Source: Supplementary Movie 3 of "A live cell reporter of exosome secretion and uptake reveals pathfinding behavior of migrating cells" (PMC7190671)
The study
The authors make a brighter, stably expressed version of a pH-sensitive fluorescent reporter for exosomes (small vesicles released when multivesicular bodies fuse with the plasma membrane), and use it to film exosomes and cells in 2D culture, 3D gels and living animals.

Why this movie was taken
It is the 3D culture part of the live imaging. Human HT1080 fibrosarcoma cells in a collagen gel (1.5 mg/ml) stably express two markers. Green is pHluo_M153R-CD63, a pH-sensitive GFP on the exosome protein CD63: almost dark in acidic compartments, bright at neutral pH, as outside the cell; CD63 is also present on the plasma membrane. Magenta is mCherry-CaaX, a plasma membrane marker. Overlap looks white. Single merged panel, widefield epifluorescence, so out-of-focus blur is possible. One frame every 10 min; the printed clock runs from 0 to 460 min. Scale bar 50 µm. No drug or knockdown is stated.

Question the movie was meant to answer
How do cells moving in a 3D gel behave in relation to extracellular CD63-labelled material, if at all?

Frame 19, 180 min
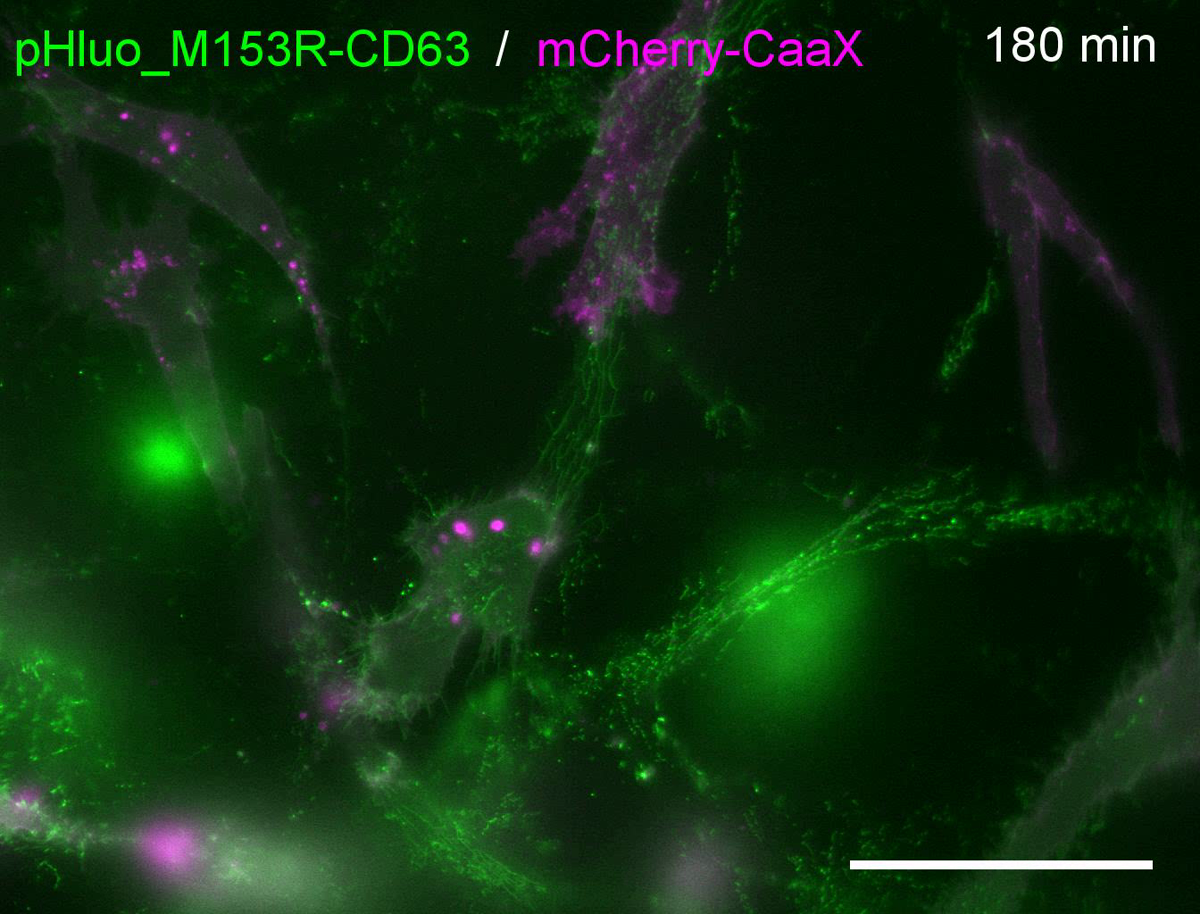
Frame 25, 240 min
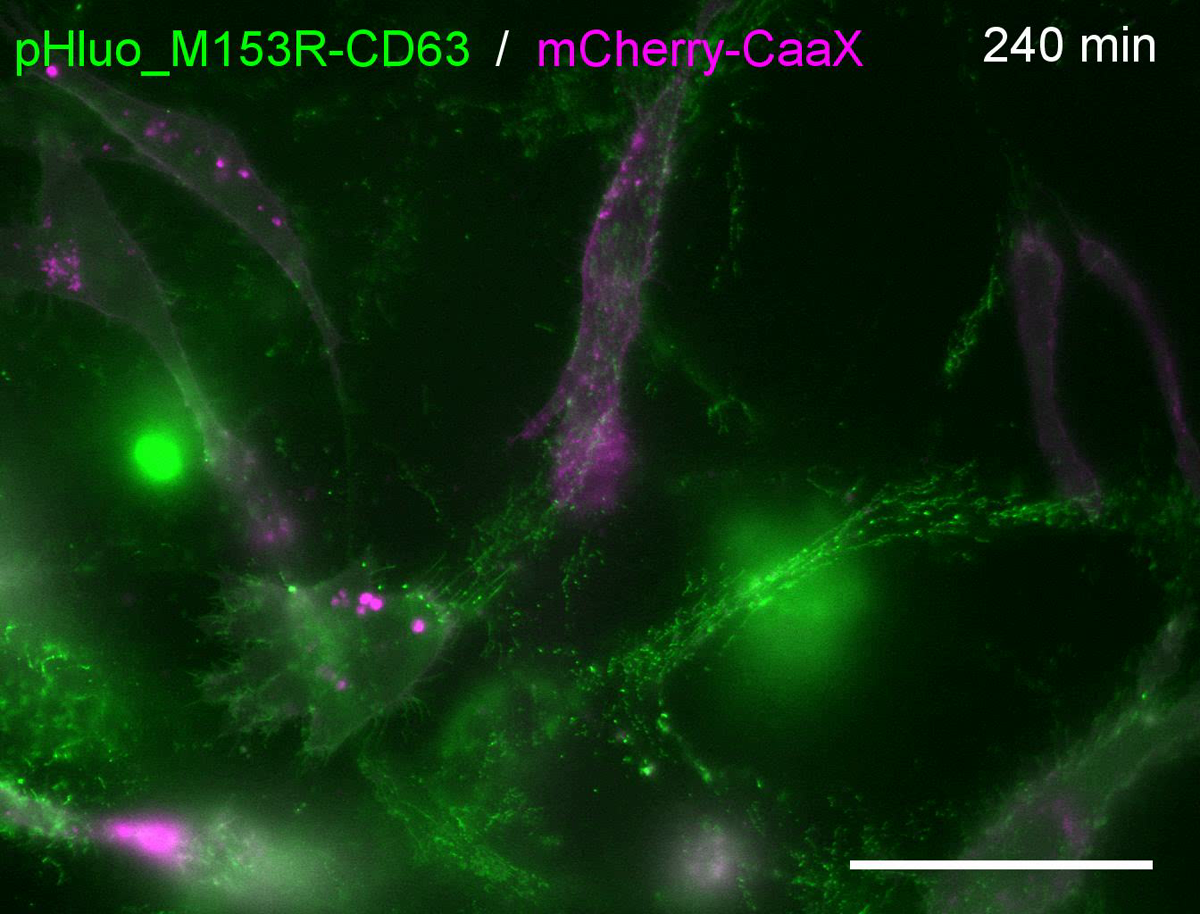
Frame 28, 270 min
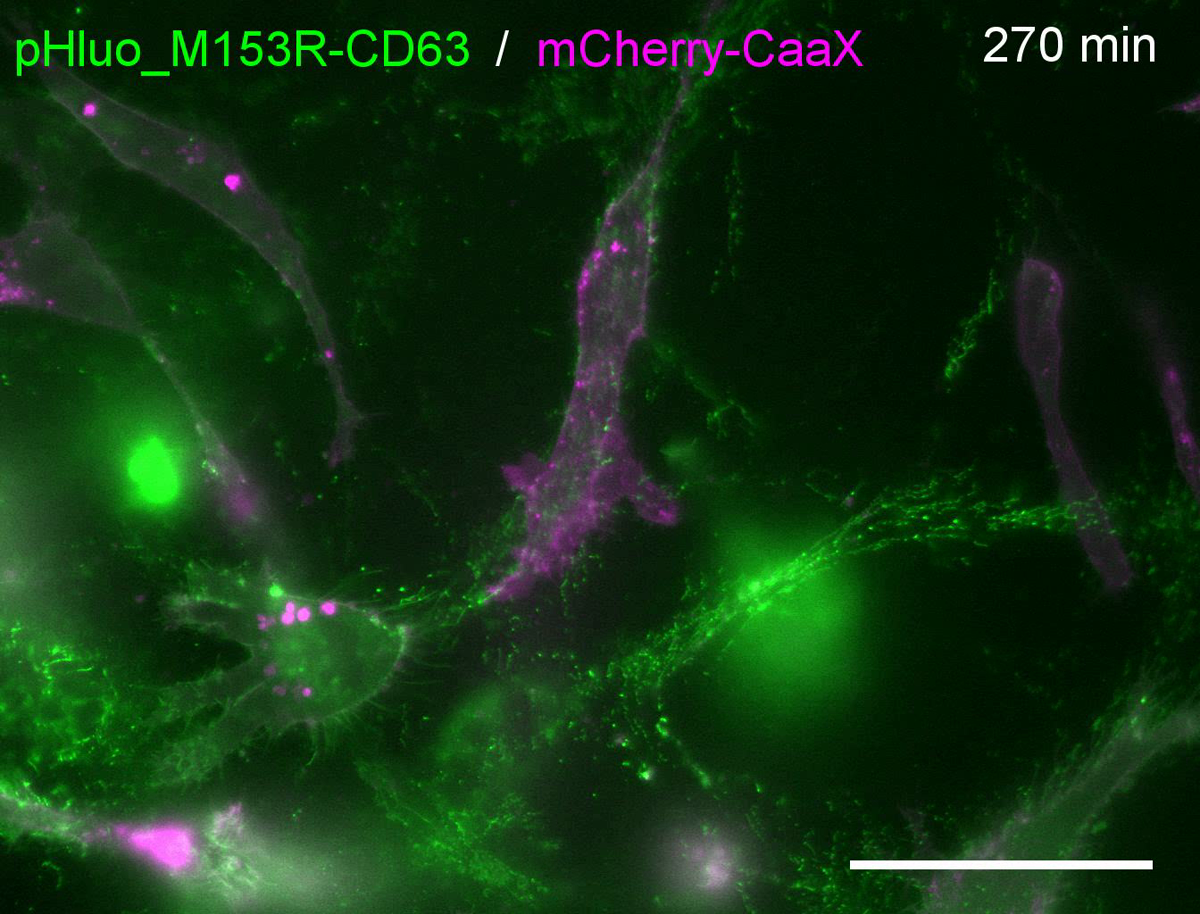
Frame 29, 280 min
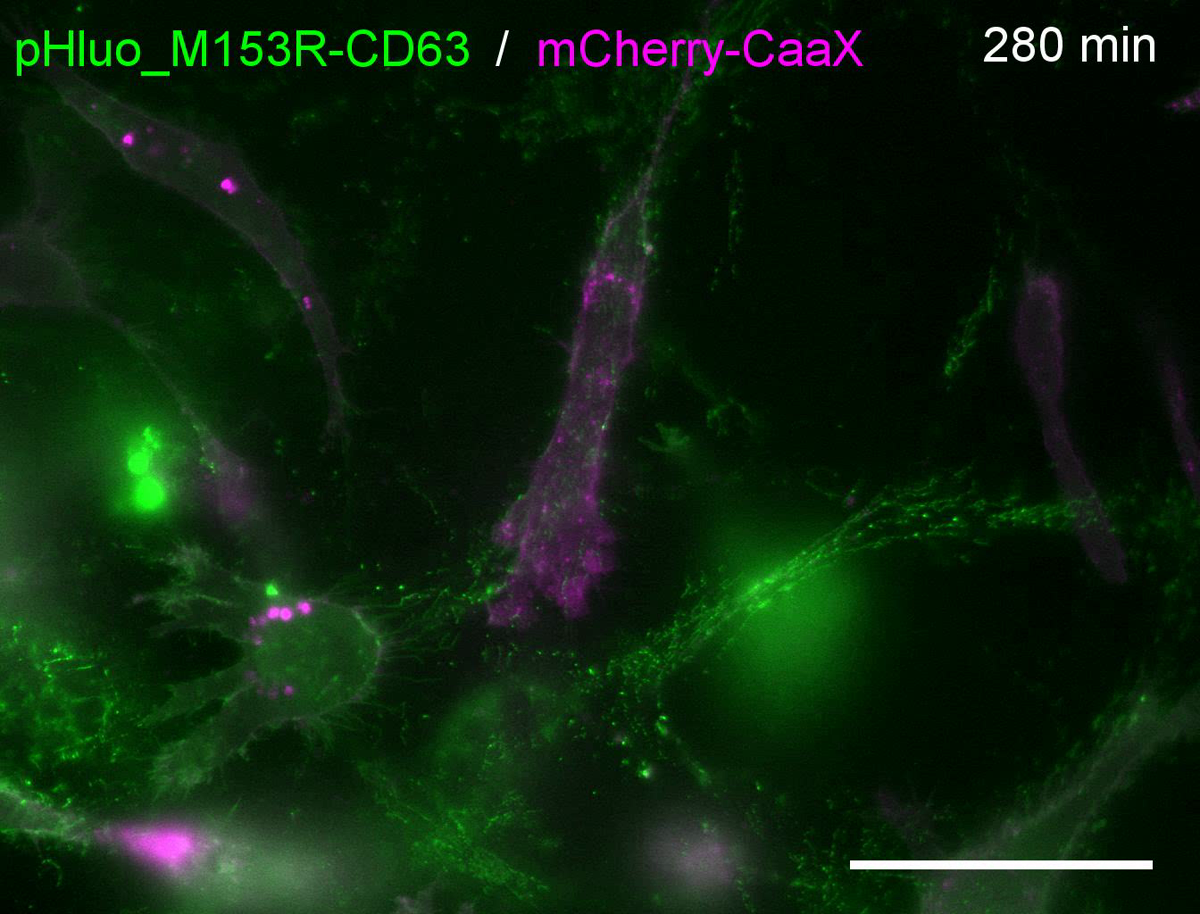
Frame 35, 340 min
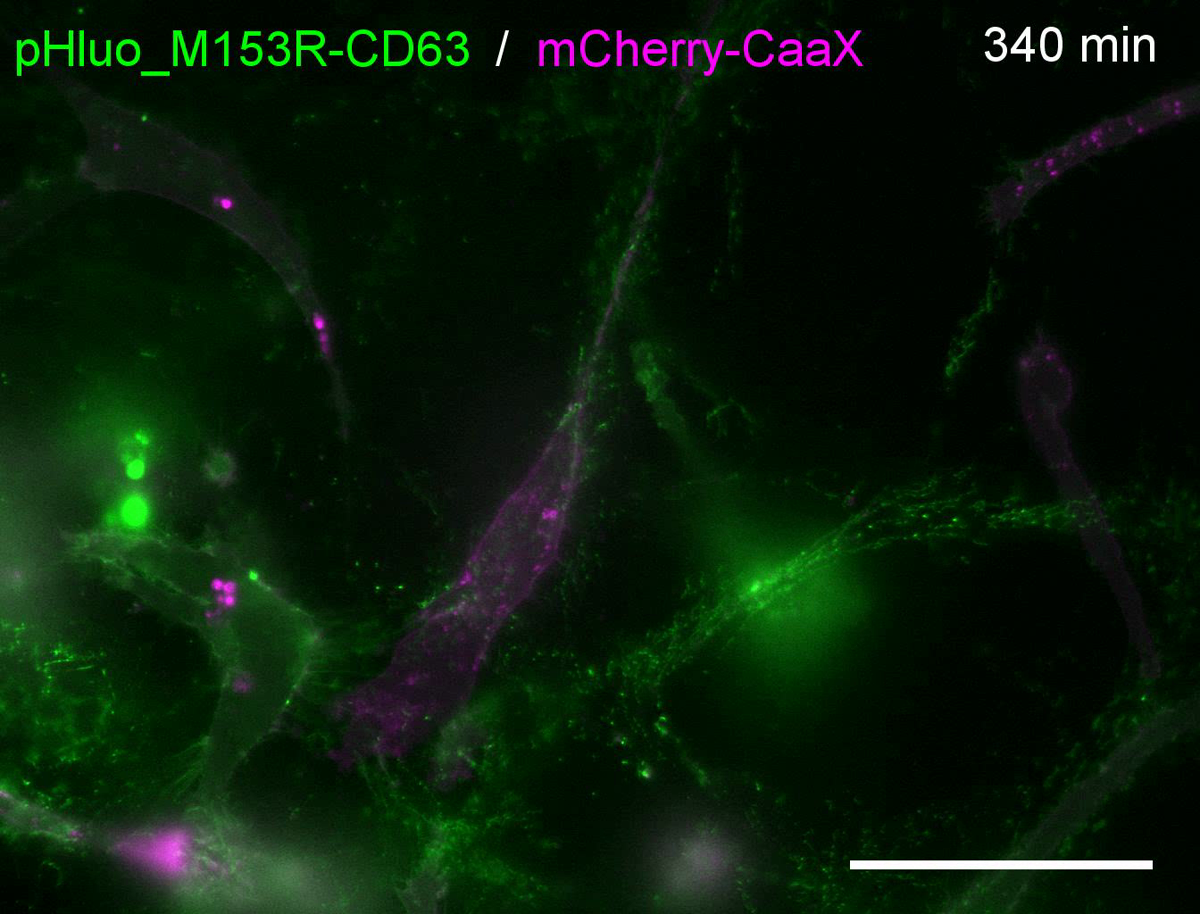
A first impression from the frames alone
A row of extracellular puncta appears to condense into one spot that rides on the membrane and then vanishes. Seen: several bright puncta at 190-220 min are replaced by one or two at 230-240 min. A single brighter spot follows at 260-300 min, moves with the leader's edge after about 310 min, and is gone by 360 min. Large mCherry-filled endosomes gather next to it. Inference: this sequence resembles gathering, capture and then internalisation with quenching. Focus change, detachment or dispersal remain possible.

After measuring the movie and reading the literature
Bright remnants gather, ride along, then blur out
In one event in one movie, a tumour cell in a gel gathered a short row of bright left-over material into one spot and carried it for about two hours; the spot then blurred, so swallowing and acidification are not shown.

This report rests on one event in one cell of one movie, filmed in a single plane every ten minutes. No depth information and no pH-stable CD63 tag exist here, so swallowing and acidification cannot be tested directly.

The observation holds. The leading cell reaches a short row of CD63-bright objects at about 180-190 min. Three objects become two, then one, by 230-240 min. The spot rides on the cell's upper margin, about 15 µm from the row centre by 350 min, while a fixed deposit beside the path shifts about 2 µm and keeps its light. Drift or gain change cannot explain it.

What is gathered is less certain. Earlier frames show the site as a tether between separating cells, then the end of a retracting tail, and a thread still leaves it later. I infer cell remnants. The red marker does not settle this, because the fixed deposit's red ratio varies as widely. Nor is simple addition shown: light falls from 17-23k in the row to 7k, then rises two- to threefold with saturation. Stacking in depth or new signal remain possible.

The ending was read as internalisation with quenching. As the sharp peak collapses between 350 and 360 min, the width grows from 3.3 to 9.4 px, fitted light is roughly kept, and the patch partly sharpens again. As a control I followed real uptake in Movie 7: in 2 of 2 usable deposits, green fell to near zero while red stayed, leaving little halo. Here about half or more of the excess green remains. That favours local defocus or spreading over full quenching.

Three results speak against too firm a verdict. Up to half of the light may be lost. Similar blobs occur at 9 of 103 other cell positions in the first blurred frame. Fixed deposits stayed nearly as sharp at that step, so any focus change was local. I put defocus or spreading at 65% and quenching at 25%.

The paper's deposits are internalised a median 6 min after contact and acidify a median 7 min later; this spot stayed bright for at least 110 min. Fig. 4c stops before the event. The paper does describe capture of single deposits and rear reorganisation by retraction fibres. Gathering by a following cell was not seen in the four other movies opened, none in 3D. What is left as new is modest: several remnants brought together and carried for two hours, once. A z-stack with a stable red CD63 tag would decide its fate.

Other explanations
For the ending (exclusive): defocus or spreading 65%; endocytosis with acid quenching 25%; detachment or other 10%.
Quenching. For: sharp spot goes in one 10-min frame, possible within the paper's 7-min median acidification; up to half the excess lost; residual not unique; large mCherry endosomes lie beside it at f27-31; uptake is real in these cells (Movie 7). Against: residual patch that partly sharpens; 2 of 2 usable quench controls leave almost no green; 110 min bright versus median 6 min from contact to uptake, though uptake could simply have been late.

For the forming (exclusive): gathering and carriage 70%; projection only, puncta stacked in z in a widefield plane, 15%; row lost while the cell's own secretion or membrane fold makes the spot 15%. The last is favoured by the rise with growing width at f25-28 and opposed by the continuous track.

Stage drift, refocus of the whole field or gain change as cause of the transport: under 5%, given the fixed deposits.

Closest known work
Nearest, opened: PMC7190671 (source). Same cells and reporter, deposits captured by cells and partly moved by retraction fibres. Left as new: several pieces brought into one spot by a following cell in 3D and carried about 15 µm for about two hours; one event only. PMC9023195 (opened in passages, review): membrane remnants on retraction fibres (migrasomes) are taken up by surrounding cells; no gathering in the passages read. Listing only, not opened: PMC4435734 (exosome secretion and directional movement), PMC9091308 (EV-rich trails and coordinated migration), PMC12803517 (exosomes induce filopodia). Seven searches listed no report of gathering followed by carriage; they match titles and abstracts only.

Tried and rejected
Drift: rejected. Light conserved on merging: failed. Red as a stable marker inside the spot after f27: unusable, colour ringing. Fit at f40: diverged, not used. Membrane-rich puncta: not established; the fixed deposit's ratio varies widely, and three of the few trail spots are not shown to be independent of nearby cells. Residual patch as unique to the old spot: not supported at f37-38. Movie 7 deposit B: spoiled by an overlaid arrow. Search for the same gathering in Movies 1, 2, 5, 7 was by eye only.

